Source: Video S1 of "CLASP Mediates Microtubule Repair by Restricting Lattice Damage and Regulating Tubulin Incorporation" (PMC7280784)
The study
The authors use purified proteins, with no cells, to ask whether the microtubule-associated protein CLASP2α affects what happens to damaged microtubule lattices. They test the full-length protein and TOG2-S, a fragment made of its TOG2 domain plus the adjacent positively charged disordered region.

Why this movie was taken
It belongs to the laser damage experiments. Dynamic microtubules were grown from GMPCPP-stabilised seeds on coverslips with porcine tubulin including Rhodamine-tubulin, at 30 °C, and imaged by TIRF. A 532 nm pulsed laser was aimed very close to the lattice to damage it locally. Three stacked panels: top, tubulin alone (grey); middle, tubulin (magenta) with 30 nM GFP-CLASP2α (green); bottom, tubulin (magenta) with 30 nM GFP-TOG2-S (green). Magenta and green overlap looks whitish. Yellow arrowheads point to the laser-damaged site. Frames are 100 ms apart; the printed clock runs from 0.0 to 49.9 s. Scale bar 2 µm.

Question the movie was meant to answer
What happens to a microtubule's shape and to its tubulin and GFP signals, at the damaged site and elsewhere, after the laser hit, and does it differ between the three conditions?

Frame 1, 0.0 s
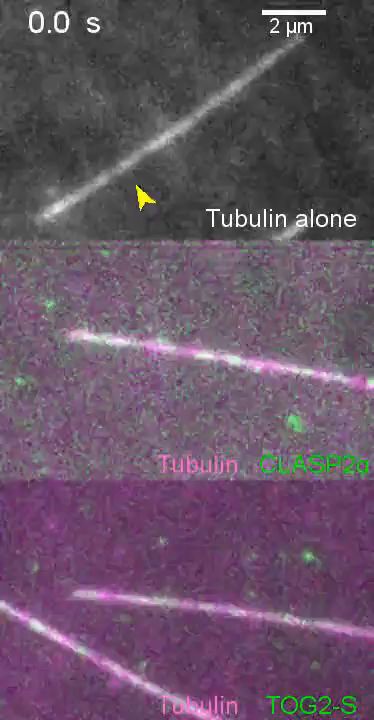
Each microtubule here is a hollow tube of αβ-tubulin dimers, normally about 25 nm wide and bound side by side into protofilaments. It grows from a GMPCPP seed by adding GTP-tubulin at its ends. GTP hydrolysis then leaves a strained GDP lattice behind the growing end, and this is kept from peeling apart by lateral contacts and the stabilising end cap. A laser hit that removes or breaks dimers mid-shaft should expose unprotected GDP-tubulin. The tube could then bend at the weak point, sever and depolymerise, or regain tubulin from solution. The experiment asks whether CLASP2α, or its TOG2-S fragment, shifts that balance.

At the start, the lattices look mechanically sound: in all three conditions the microtubules run nearly straight and unbroken, as expected of such stiff polymers. The tubulin-alone microtubule shows no kink or clear gap beside the arrowhead, so the damage has either not happened yet or is too small to resolve, since a few missing dimers lie far below the optical limit. CLASP2α already occupies the shaft in discontinuous patches where GFP overlaps tubulin, and TOG2-S also decorates its microtubules unevenly. Both probably bind intact lattice weakly and reversibly, so this patchy signal is the baseline against which any recruitment to damage must be judged.

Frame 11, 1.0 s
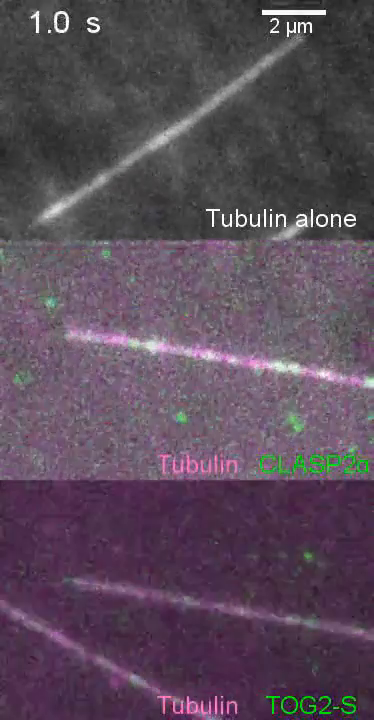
All three lattices hold together through this second, with no kink, break or lasting local change in the tubulin-alone microtubule. If the arrowhead at 0.0 s marked the hit, the tube has not come apart there. GDP lattice exposed by a complete cut typically shrinks at a few tenths of a micrometre per second, so a gap should now be near the resolution limit. Smaller damage could still be hidden.

The ends of the CLASP2α and TOG2-S microtubules swing sideways by a few tenths of a micrometre while the shafts stay nearly straight, probably thermal motion of a weakly tethered end. The GFP patches rearrange within fractions of a second, supporting brief binding or diffusion along the lattice, though noise contributes, and none persists as a recruitment site. TOG2-S flickers at the swinging end without building up. The dimming at 1.0 s affects lattice and background alike, so it is an illumination change, not tubulin loss.

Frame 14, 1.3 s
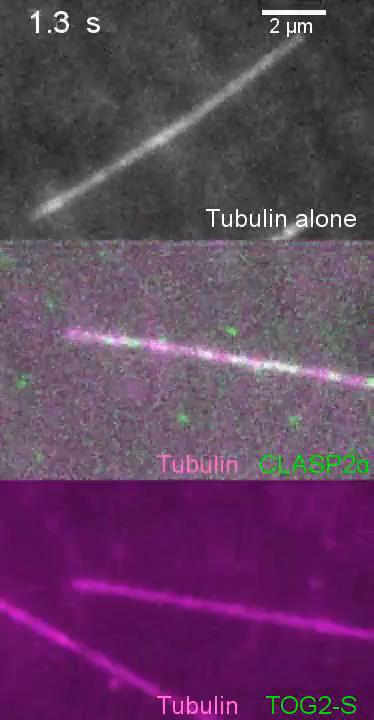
The tubulin-alone microtubule may be starting to flex: its lower end drifts sideways by about a quarter of a micrometre over 0.3 s, and the shaft becomes very slightly bowed while staying continuous. Lattice weakened on one side could bend like this, but so could an intact tube with a loosely tethered end. The bend is still within the thermal swings already seen, so only one that persists or sharpens at a fixed point would indicate damage.

The CLASP2α microtubule stays straight, and its GFP patches keep redistributing without a lasting focus.

The TOG2-S microtubules reappear intact and almost in place after a brief blackout, with no gap or severing. Background and lattice vanished and recovered together, and GFP is now missing everywhere while tubulin is bright, so the recording has probably switched to the tubulin channel alone. Absent GFP therefore cannot be read as TOG2-S release, nor the brighter tubulin as incorporation.

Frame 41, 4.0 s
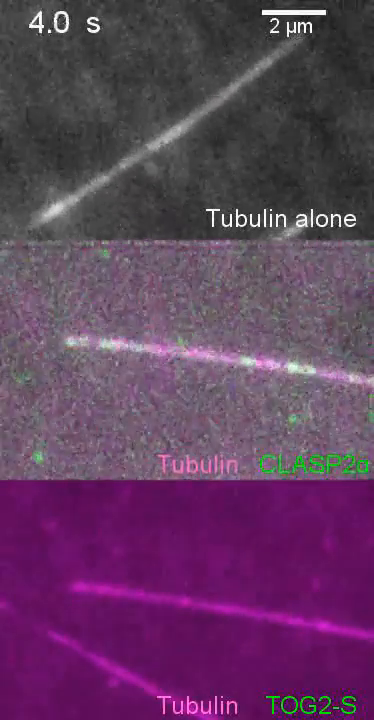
One of the two TOG2-S microtubules, the neighbour running out of view, abruptly loses a stretch of visible lattice. It is continuous until 3.6 s, when the whole panel brightens for 0.1 s; by 3.7 s a roughly 1.5 µm gap separates its in-line remainder from a faint stub. The timing points to a laser pulse, which would excite Rhodamine-tubulin across the field, although no arrowhead marks this site. Ordinary shrinkage from a cut would open less than 0.1 µm in that time, so the pulse destroyed or bleached this stretch directly. Bleached tubulin could still bridge the gap. Whether the exposed ends shrink will help separate these. The missing GFP signal still hides any TOG2-S response.

The other TOG2-S microtubule bends gently and straightens again, as elastic, intact lattice would. The tubulin-alone shaft also stays continuous and its bow has not sharpened, which weakens the idea of early damage there. CLASP2α keeps redistributing. One GFP spot stays put while the shaft shifts past it, so it is probably stuck to the coverslip rather than recruited.

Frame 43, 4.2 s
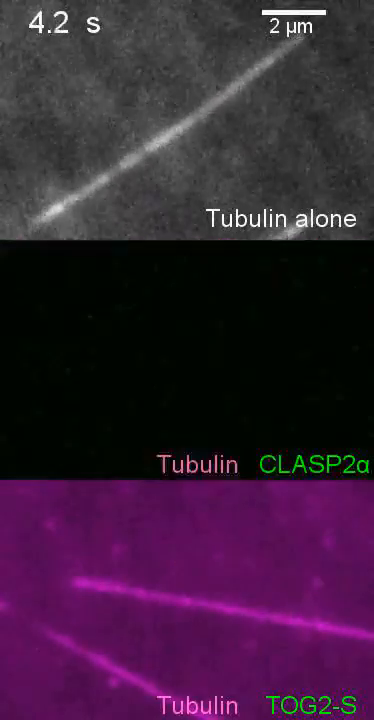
The CLASP2α microtubule cannot be followed at 4.2 s, and nothing suggests that it fell apart. Its lattice was still continuous at 4.1 s, when lattice, GFP patches and background had all dimmed together. Everything then vanished, including GFP spots off the microtubule, within 0.1 s. Catastrophic shrinkage takes many seconds to consume a polymer this long and would not darken the surrounding solution. The TOG2-S panel went dark in the same way and came back with tubulin alone, so this is probably another change of imaging channel. It is not the sign of a pulse: the neighbouring TOG2-S lattice was lost at a bright flash, not a blackout.

The gap in that neighbouring microtubule persists without measurable widening. That does not yet separate cutting from bleaching, because ordinary shrinkage would remove less than 0.1 µm in 0.2 s. The other TOG2-S microtubule only swings slightly at its end, and the tubulin-alone shaft remains continuous and nearly straight, with no evidence of a weak point.

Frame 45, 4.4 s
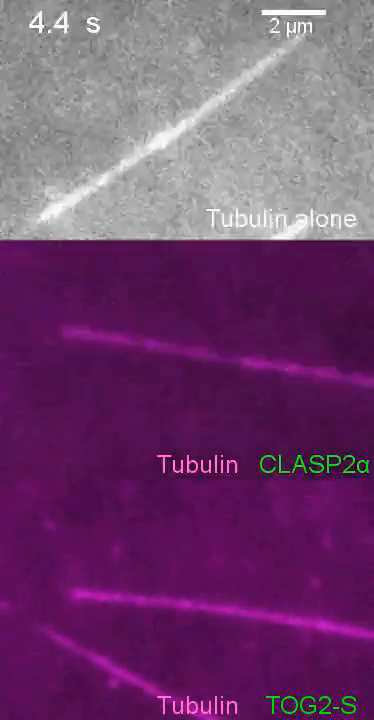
The CLASP2α microtubule has come through the dark interval in one piece: its tubulin returns faintly at 4.3 s and clearly at 4.4 s, along the same nearly straight line and with its end in place. This confirms that the polymer did not depolymerise. A slightly dimmer stretch partway along could be uneven labelling, compression or early damage, and only its persistence would make it meaningful. GFP has not returned with the tubulin, on or off the lattice, so CLASP2α occupancy cannot be judged, just as for TOG2-S.

The tubulin-alone lattice remains unbroken and unkinked. Its sudden brightening at 4.4 s is shared by the background, so it reflects illumination or display rather than tubulin incorporation, and may accompany a laser pulse.

The intact TOG2-S microtubule swings its end about 0.4 µm into a shallow, smooth curve, which fits thermal bending of a continuous tube better than a hinge at a weak point. Its neighbour's gap has not measurably widened.

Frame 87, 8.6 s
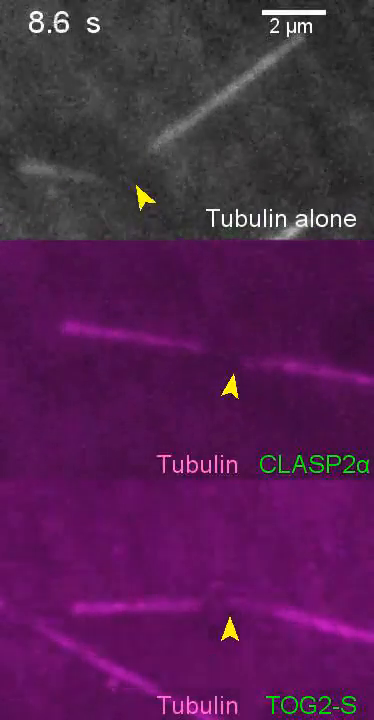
All three lattices have now been hit. Both protein-containing panels flash at 5.1 s, and by 5.2 s the CLASP2α microtubule has a tubulin-poor gap of roughly 1.4 µm; TOG2-S has one too, partly hidden by its laser label. In tubulin alone, flashes at 4.4 and 5.5 s leave the shaft continuous, but one at 7.1 s is followed at 7.2 s by a dark stretch nearly 2 µm long. Loss within 0.1 s means that the pulse bleached or destroyed tubulin directly, rather than ends shrinking. The flashes are probably rhodamine excited by stray pulse light.

Tubulin alone loses stiffness most clearly: within about 0.5 s of the hit the outer segment swings more than 40° out of line and stays there to 8.6 s. That is a hinge, not a smooth thermal curve. The segment stays nearby, so a bleached, weakened strip of lattice may still join it, although full severing is possible. The shaft's edge does not clearly retreat.

The CLASP2α segments stay nearly collinear, whereas the TOG2-S microtubule stays straight for about a second, then settles by 6.8 s into a bend of 15–18°. These differences could reflect protein, dose or tethering. GFP remains unreadable. The neighbouring TOG2-S gap still has not widened, which favours bleaching or stable ends over shrinkage.

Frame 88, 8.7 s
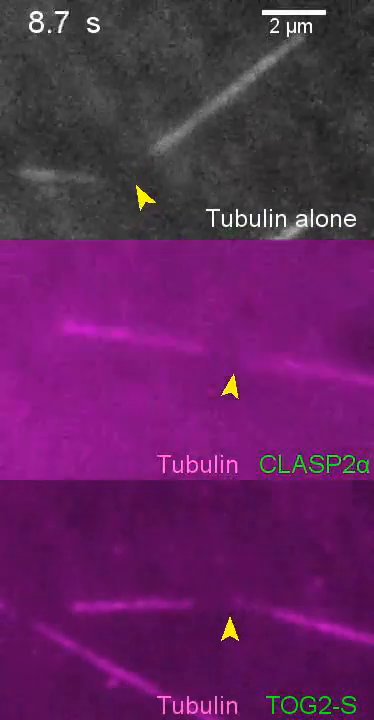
None of the three damaged microtubules visibly repairs or falls apart in this 0.1 s, as expected when shrinkage would remove only a few hundredths of a micrometre. The tubulin-alone outer segment pivots by a few degrees and shifts by less than 0.2 µm while staying sharply out of line. This is probably thermal motion of a loosely held piece, and it does not settle whether dark lattice still joins it to the shaft.

The CLASP2α segments stay nearly collinear across their gap. Their panel brightens abruptly and evenly, lowering the lattice contrast, as it did when the gaps formed. This is therefore probably a further laser pulse, not tubulin entering the damage, and the CLASP2α site may be receiving more than one dose. Brighter spots along the shaft lie away from the laser mark and are no evidence of repair.

TOG2-S keeps its shallow bend. The segment beside its gap looks about 0.2 µm shorter, but that is too fast for ordinary depolymerisation, so a faint tip fading into the background is likelier. GFP is still unreadable.

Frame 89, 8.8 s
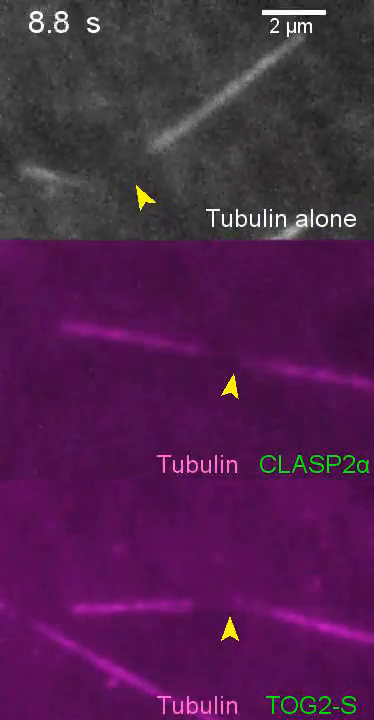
The tubulin-alone microtubule keeps flexing at its damaged region. Its outer segment swings another 10° or so in 0.1 s, bringing the angle across the dark stretch to about 50°. The far end stays almost in place while the edge facing the damage moves, so the segment is probably held at or near that far end and jostled thermally. This would suit a soft, bleached bridge of surviving protofilaments, but also a severed piece still tethered to the surface. The segment's inner edge also looks about 0.4 µm shorter, too much for ordinary shrinkage in this time; it more likely blurred or tilted out of the thin TIRF layer.

The CLASP2α microtubule reappears clearly as the background falls again, confirming that the brightening was not tubulin binding. Its segments remain collinear across an unfilled gap of roughly 1.4 µm. The TOG2-S microtubule keeps its shallow bend and gap without measurable change. Neither protein's GFP is visible, so recruitment remains untested.

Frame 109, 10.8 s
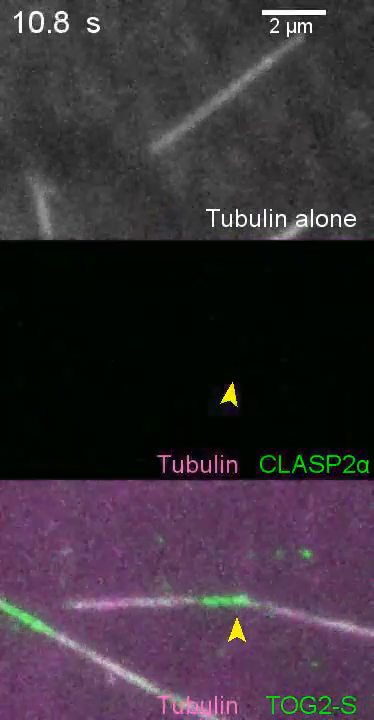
The tubulin-alone microtubule now looks severed. Its outer segment turns by roughly 115–120° in two seconds, fastest between 8.9 and 9.3 s, and drifts, leaving its nearest visible end almost 4 µm from the shaft. A dark bridge of about 2 µm should not span that, so my earlier idea that lattice still joined them is now unlikely. The shaft's cut edge shows no measurable shrinkage yet.

The TOG2-S microtubule keeps its shallow bend of about 9–16°, and when GFP returns, TOG2-S forms a line through the tubulin-poor gap, already present at 9.2 s and persisting to 10.8 s. Bleached lattice therefore probably still bridges the gap, with TOG2-S concentrated on damaged tubulin, though missing rhodamine exaggerates the contrast. The neighbour's gap is filled likewise, supporting injury with bleaching over complete removal. Recruitment began unseen, and this is not yet evidence of new tubulin.

The CLASP2α joint starts to give, bending from nearly straight to about 6–8° between 9.2 and 10 s, during further flashes that may be more pulses. The panel then goes dark, probably for the same switch back to GFP imaging that revealed TOG2-S.

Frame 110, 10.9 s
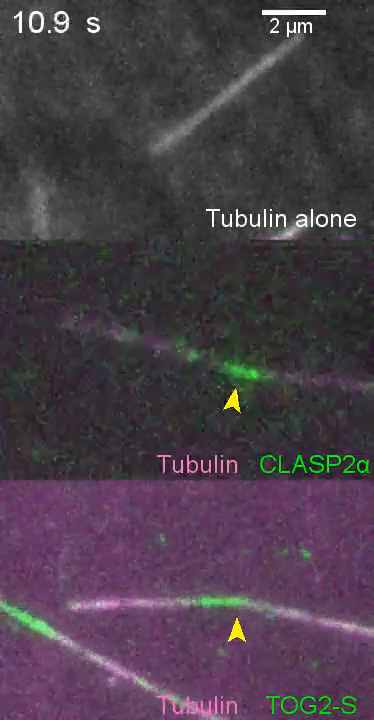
CLASP2α is now concentrated on the damaged lattice. When its GFP channel returns, the strongest signal is a focus about 1 µm long at the laser mark, lying in the tubulin-poor gap and in line with the two dim segments. Only weaker patches dot the shaft elsewhere, unlike the shifting, similar patches before the hit. CLASP2α probably binds surviving but bleached lattice there, perhaps at exposed dimers or protofilament edges. Recruitment happened somewhere in the unreadable interval since 4.1 s, so the abrupt appearance says nothing about binding speed. Missing rhodamine exaggerates the contrast, and the GFP cannot yet be taken as repair. The return of GFP after the blackout strengthens the channel-switch explanation.

TOG2-S still spans its gap and its microtubule keeps the same shallow bend, so its binding is sustained. In tubulin alone, the detached piece blurs while the shaft stays sharp, as expected of a loose fragment moving or tilting off the surface; the shaft's cut edge has not measurably shrunk.

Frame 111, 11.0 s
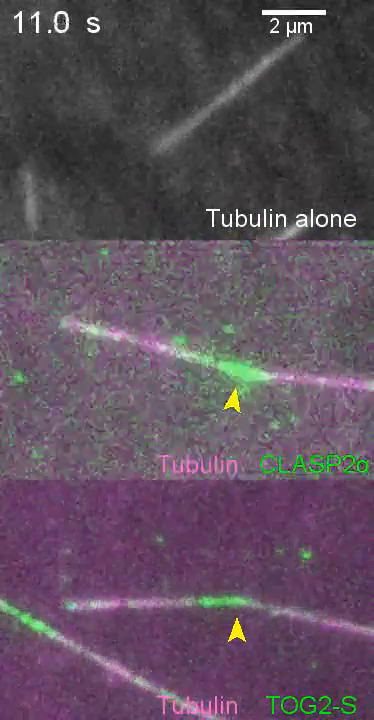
CLASP2α remains concentrated on the damaged lattice, and with tubulin now clearly visible alongside it, the focus fills the rhodamine-poor gap from one segment to the other. Weaker GFP overlaps tubulin on the flanking shaft, so CLASP2α binds there too, but far less densely. The focus looks longer and broader than at 10.9 s, but the background and the whole microtubule brightened with it, so this is mostly illumination or display rather than a burst of binding. The two segments meet at only about 10°, suggesting that a bleached, still load-bearing lattice joins them. Whether CLASP2α stiffens it cannot be told from this, and no tubulin has visibly returned.

TOG2-S keeps its GFP line and shallow bend unchanged. In tubulin alone, the detached fragment comes back sharp after a shift of roughly 0.25 µm, which supports a free piece moving in and out of the TIRF layer rather than dissolving. The shaft's cut edge stays put.

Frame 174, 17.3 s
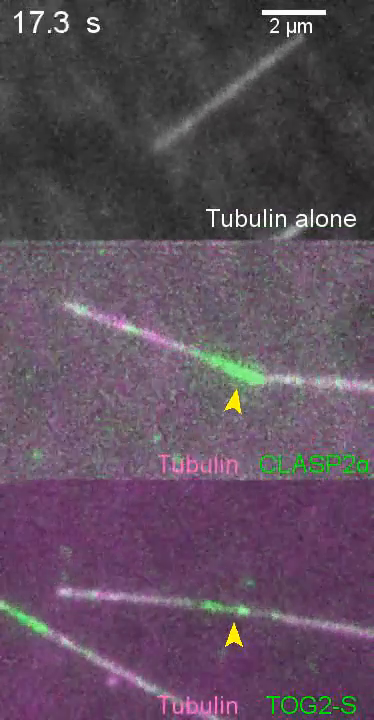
The TOG2-S microtubule is straightening across its damage. Its bend stays near 10–18° until 14.6 s, then falls to about 9° by 15.2 s and to about 4° by 17.3 s. The two sides still move as one filament, so load-bearing lattice very probably joins them. Straightening could mean that incorporated tubulin is restoring stiffness, but slow thermal flexing of a soft joint is equally possible. TOG2-S stays on the damage, though its line looks shorter and patchier, perhaps through unbinding or bleaching. One pale spot is too little to show tubulin return. Its free tip lies about 0.3 µm farther from the damage, so the end is probably growing.

The CLASP2α microtubule bends the other way, from about 10° to about 17°, mainly at the inner edge of its persistent focus. CLASP2α has therefore not made this joint rigid, while its weaker shaft patches keep redistributing.

In tubulin alone, the loose fragment pivots and disappears by about 15 s, probably by drifting away. The shaft's cut edge does not measurably retreat in six seconds, so severing has not triggered rapid shrinkage; it may be a stable minus end or GMPCPP seed.

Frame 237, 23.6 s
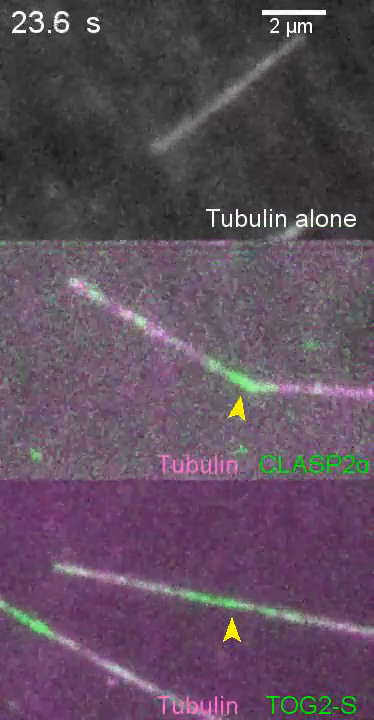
The two repaired-or-not joints now behave differently. The TOG2-S microtubule becomes straight by about 19 s and stays within a few degrees of straight until 23.6 s, although its free end still swings. A soft hinge should keep flexing, so this favours a stiffer joint, perhaps through lattice repair, but tethering could also hold it. TOG2-S again forms a nearly continuous line across the damage, so its earlier patchiness was probably exchange or noise rather than lasting loss. The gap remains tubulin-poor, so repair is not yet shown. The tip keeps moving outward, by about 0.25 µm, while marks along the lattice stay fixed, so it is growing.

The CLASP2α microtubule instead bends progressively, from about 17° to nearly 30° by 22.6 s, then holds. The bend stays at one end of the CLASP2α focus, marking a still weak but load-bearing point. Tubulin signal at the inner edge of the gap rises from about a quarter to about half of that in the flanking lattice, shortening the tubulin-poor stretch from about 2 to 1.5 µm. This is the first sign of tubulin return under CLASP2α, although the sharpening corner makes it uncertain and the centre does not change.

In tubulin alone, the cut edge does not shrink and extends by only about 0.1 µm.

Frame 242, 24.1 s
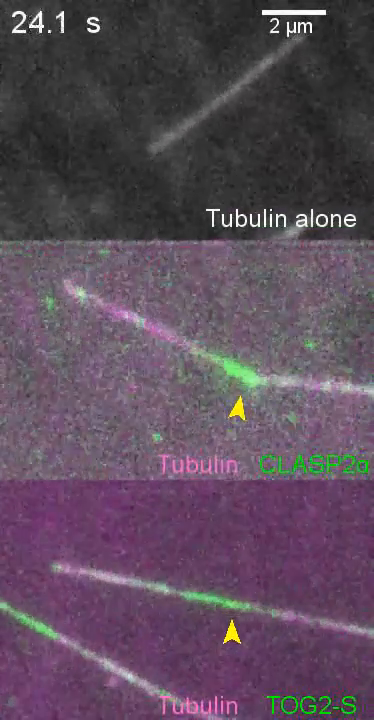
The CLASP2α-bound joint is still a flexible hinge, but it now eases back a little. Its bend falls from nearly 30° to a little over 20° within half a second, and the corner shifts by roughly 0.25 µm. A change this small and fast fits thermal flexing of weakened lattice, so it is no evidence yet that stiffness is returning. The CLASP2α focus travels with the corner while a nearby spot on the glass stays put, which shows that the protein is held by the damaged lattice rather than stuck to the coverslip. The focus looks broader at 24.1 s, but its width and length fluctuate from moment to moment. That makes its earlier thinning weak evidence for loss of CLASP2α. GFP on the flanking shaft keeps rearranging, and no tubulin has clearly refilled the gap.

The TOG2-S microtubule stays straight with its GFP still on the damage, and the tubulin-alone cut edge does not measurably move.

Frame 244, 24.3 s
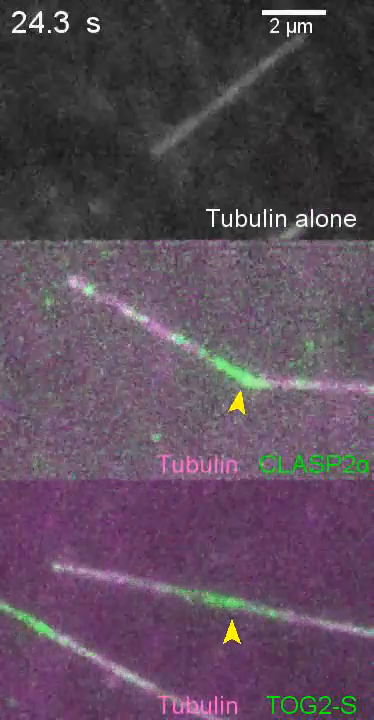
None of the joints changes state in these 0.2 s. The CLASP2α-bound hinge stops easing back: its bend returns from a little over 20° to the high twenties as the outer segment's free end moves about 0.2 µm. This reversal supports thermal flexing of a weak joint over recovery of stiffness at 24.1 s. CLASP2α stays concentrated at the damage and now follows the corner as a thinner, slightly curved band, as expected of protein bound along continuous but bent lattice. Small GFP spots on the outer shaft appear and shift, consistent with brief binding or diffusion there, while the focus persists.

TOG2-S remains on its nearly straight microtubule. Its GFP line looks longer and patchier, but varies this much between moments, so it shows no net binding or spreading. Neither gap gains resolvable tubulin in so short a time. The tubulin-alone cut edge stays put; its brief brightening is shared with the background and is not regrowth.

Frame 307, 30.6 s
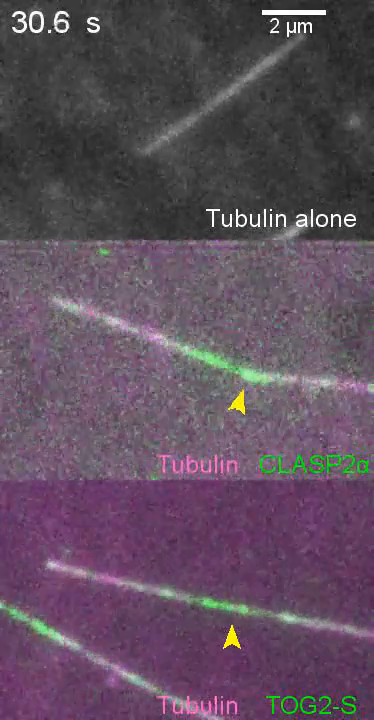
The CLASP2α-bound joint is partly straightening and, unlike before, it stays straighter. Its bend falls from the high twenties to about 20° by 25 s and about 15° by 28 s, then holds there until 30.6 s as the free end swings roughly 0.8 µm. This could mean that incorporated tubulin is stiffening the lattice, but a soft hinge settling in a new position, or a change in tethering, would look the same. CLASP2α remains concentrated at the corner while nearby GFP spots on the glass disappear, perhaps because exchange from solution renews it.

The TOG2-S microtubule curves by up to about 8° from 27.4 to 29.6 s, then nearly straightens. This weakens my earlier suggestion of a stiffened joint. TOG2-S stays on its tubulin-poor stretch. In the neighbouring microtubule's gap, however, tubulin signal climbs over several seconds from about 0.3 to above half of the flanking level while TOG2-S remains. Tubulin is probably entering that damaged lattice or an end is growing across it.

In tubulin alone, the cut edge extends by about 0.15–0.2 µm while marks along the shaft stay fixed, which favours slow regrowth over sliding.

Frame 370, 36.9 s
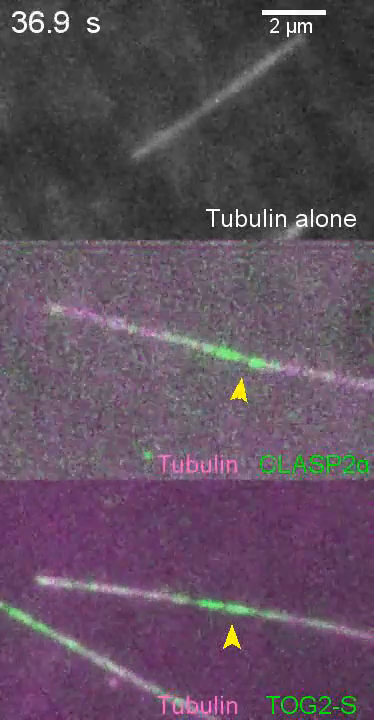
The CLASP2α-bound joint has become nearly straight, continuing the change that began earlier. Its bend stays mostly near 11–14° until 35.8 s, then falls within about 0.3 s to roughly 5°, with both segments aligned through the GFP focus at 36.9 s. After reaching nearly 30°, this trend fits a lattice regaining stiffness, probably through tubulin incorporation. The last step is fast, however, so a thermal swing or a tether letting go remains possible, and staying straight will be the better test. CLASP2α remains concentrated at the damage while weaker shaft patches rearrange. Tubulin in the centre of its gap stays at about a third of the flanking level.

The TOG2-S microtubule stays within about 7° of straight as its free end swings, and TOG2-S persists on the damage. Its tip lies about 0.2 µm farther out while the damaged site stays fixed, so the end is growing. In the neighbour's gap, tubulin reaches about two-thirds or more of the flanking level, with TOG2-S still bound.

The tubulin-alone cut end advances by about 0.4 µm along a shaft that does not slide. Without either protein this end is therefore regrowing slowly, though most of the lost segment is still missing.

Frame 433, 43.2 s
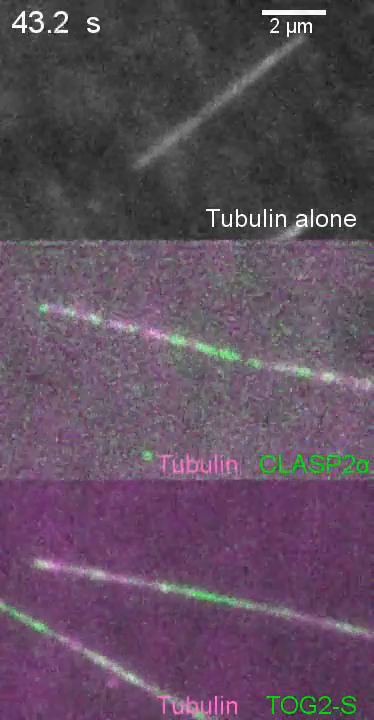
The CLASP2α-bound joint passes its first test of stability: after reaching nearly 30° earlier, it stays within about 7° of straight through all six seconds. A soft hinge should probably have swung out again, so regained stiffness, perhaps through tubulin incorporation, is now more likely than a passing thermal swing. Surface tethering could still hold the two sides in line, as the free end moves only about 0.3 µm. CLASP2α keeps its strongest signal at the damage, but its excess over the flanking shaft eases from about twofold to about 1.7-fold, and the signal breaks into shorter patches by 43.2 s. This could be partial loss as binding sites close, or bleaching and exchange. The centre of the gap stays tubulin-poor.

The TOG2-S microtubule swings its end by about 0.5 µm yet bends only a few degrees in either direction, consistent with a stiff, continuous lattice. TOG2-S remains at the damage, and the tip grows a further 0.25–0.3 µm.

The tubulin-alone cut end gains about 0.1 µm and wanders sideways, so its regrowth has slowed but not reversed.

